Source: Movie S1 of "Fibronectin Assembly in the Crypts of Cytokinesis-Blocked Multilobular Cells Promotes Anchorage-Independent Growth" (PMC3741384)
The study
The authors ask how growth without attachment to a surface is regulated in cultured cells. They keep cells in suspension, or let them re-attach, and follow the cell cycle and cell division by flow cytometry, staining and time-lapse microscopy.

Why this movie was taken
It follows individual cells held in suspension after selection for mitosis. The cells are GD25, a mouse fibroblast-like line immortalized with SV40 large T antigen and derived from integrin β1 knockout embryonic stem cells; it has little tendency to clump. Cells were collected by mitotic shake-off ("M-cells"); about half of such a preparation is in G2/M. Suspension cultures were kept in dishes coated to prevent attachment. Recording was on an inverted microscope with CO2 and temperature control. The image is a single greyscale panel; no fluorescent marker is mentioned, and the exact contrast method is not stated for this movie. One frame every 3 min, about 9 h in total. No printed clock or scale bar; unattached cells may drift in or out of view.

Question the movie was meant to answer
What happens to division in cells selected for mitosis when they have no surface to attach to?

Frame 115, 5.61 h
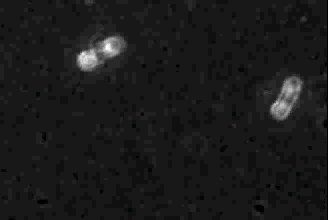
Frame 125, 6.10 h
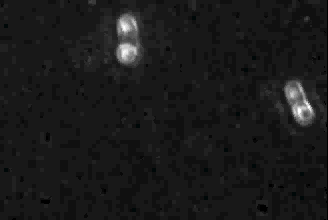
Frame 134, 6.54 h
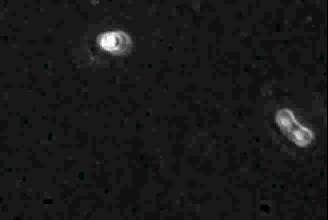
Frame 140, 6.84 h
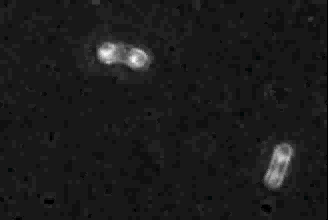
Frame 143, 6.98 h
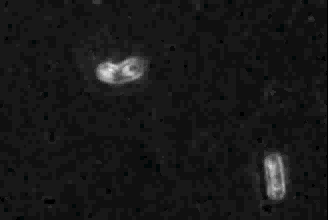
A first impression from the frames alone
A deeply cleft pair becomes a rod and keeps that shape for almost four hours. Seen: the right pair shows two round lobes with deep clefts in many views from about 1.4 to 5.1 h. From about 5.2 h it is a rod or bean with a shallow waist, through many turns, to 9.00 h. Earlier rod views lasted only minutes, so viewing angle alone is a weak explanation. Known: a free body shaped only by uniform cortical tension should round up, and furrow regression normally gives a rounded binucleate cell. Inference: the furrow may have widened part-way and then been held at a stable width by septin, anillin or microtubules. Alternatively, the two lobes may have zipped flat against each other through non-β1 adhesion such as cadherin. The two readings have opposite meanings for whether the daughters are separate.

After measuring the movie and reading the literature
A stalled dividing cell turns rod-shaped and stays so
One of two floating mouse cell pairs that had pinched almost in two lost the dark gap at its waist within minutes, about 5.2 hours into filming, and stayed rod-like for the remaining 3.7 hours; the movie cannot show whether its halves merged or pressed flat together.

The tests that would decide what happened, a membrane or cytosol label, nuclei, a z-stack or trypsin/EDTA, cannot be run on this movie. What follows is one event in one of two pairs.

The first reader saw correctly that the right pair changes and does not change back. For about four hours it is two bright lobes with a dark gap. Between frames 106 and 109, about 5.2-5.3 h, the gap fills and both flanks become continuous bright walls. Waist brightness relative to the lobes rises from a median of 0.52 to 0.70. Six of 77 later frames overlap the earlier range, but none reaches the earlier median. The left pair, in the same frames, stays cleft, so the microscope and display are not the cause. The measure also follows the right pair's original furrowing.

The change in outline is smaller than the words 'deep cleft to rod' suggest. At fixed grey levels the waist widens by 7-68% depending on level, most at the brightest level, and half-maximum width hardly steps at all. A broad dip at the waist persists, and shallow notches return late.

The meaning stays open. The authors say that daughters of other lines press together and look elongated, and that GD25 keeps distinct lobes only for several hours. Later work from the laboratory finds septin holding the bridge narrow for over 40 h in most detached fibroblasts, with few regressions. These favour contact between lobes. Continuous walls and the absence of a visible interface favour partial re-opening of the furrow. The rod does not shorten, but both readings conserve volume, so that fact does not choose between them. In Movie S2 the closely associated cell is nearly round, but it is one cell in methylcellulose. The left pair's own filled-waist views are late, shorter and reversible, so it does not repeat the event. Septin, anillin, microtubules and cadherin are all untested here.

The source paper uses this movie only to show that division is not completed in nine hours; no figure or supplement plots this change. What remains as new is narrow: the speed and the hours-long stability of the rod in a single suspended pair. Its practical use is a caution that doublets judged by shape alone cannot be sorted into pinched, pressed and re-opened cells.

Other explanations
1) Partial furrow re-opening, then held (about 40%). FOR: the step takes 2-3 frames; continuous longitudinal walls, no visible septum; the waist index returns to a level passed during first furrowing; midbody proteins are lost after about 3 h in suspended BJ cells. AGAINST: septin-protected bridges rarely regress; a regressed cell under even tension should round up; a waist dip remains. The lack of shortening does NOT separate this from rival contact: both conserve volume, and the expected shortening from the measured outline is only a few percent. I withdraw that argument from my first version.
2) Viewing angle, one cleft along the line of sight (about 8%). FOR: the third axis is unknown; 6 of 77 post frames overlap the earlier range. AGAINST: same index in every in-plane angle bin sampled (0.69-0.79); 3.7 h of tumbling.
3) Focus or height change of this pair, or late contact with debris (about 7%). FOR: it ends beside a dark speck and mean brightness falls. AGAINST: the step comes before that move, total brightness is unchanged, and the left pair does not change.

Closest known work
NEAREST: PMC6702736 (opened). Detached BJ and BJ-LT fibroblasts stay bilobular; the septin ring is kept in over 80% of BJ cells at 42 h, and only a small number regress after such long suspension, counted after re-plating. Same theme; different cells, much later timing, and no abrupt rod in the parts read. It also notes that sisters in close contact hide the bridge.
PMC3741384 (source, opened): same movie; contact and loss of constriction described in general, not this event.
PMC5823655 (passages): midbody proteins gone by 3 h in suspension, septin-7 kept, regression only if the furrow is not late.
PMC12191188 (two Methods passages): nothing on rods in what was read. PMC5058720 (word search, no match).
LEFT AS NEW: only the minute-scale timing and the hours-long stability of the rod in one suspended GD25 pair.

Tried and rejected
Waist width at 40% of peak mixed brightness with geometry and exaggerated the jump; not used. Half-maximum width gave almost no step. Length as a test between zipping and re-opening: tried, withdrawn as non-discriminating. Search for a narrow interface line: only a broad dip found, which decides nothing at this resolution. Whole-field focus, repeated frames and brightness change tested and rejected. Four further literature searches gave no closer case.

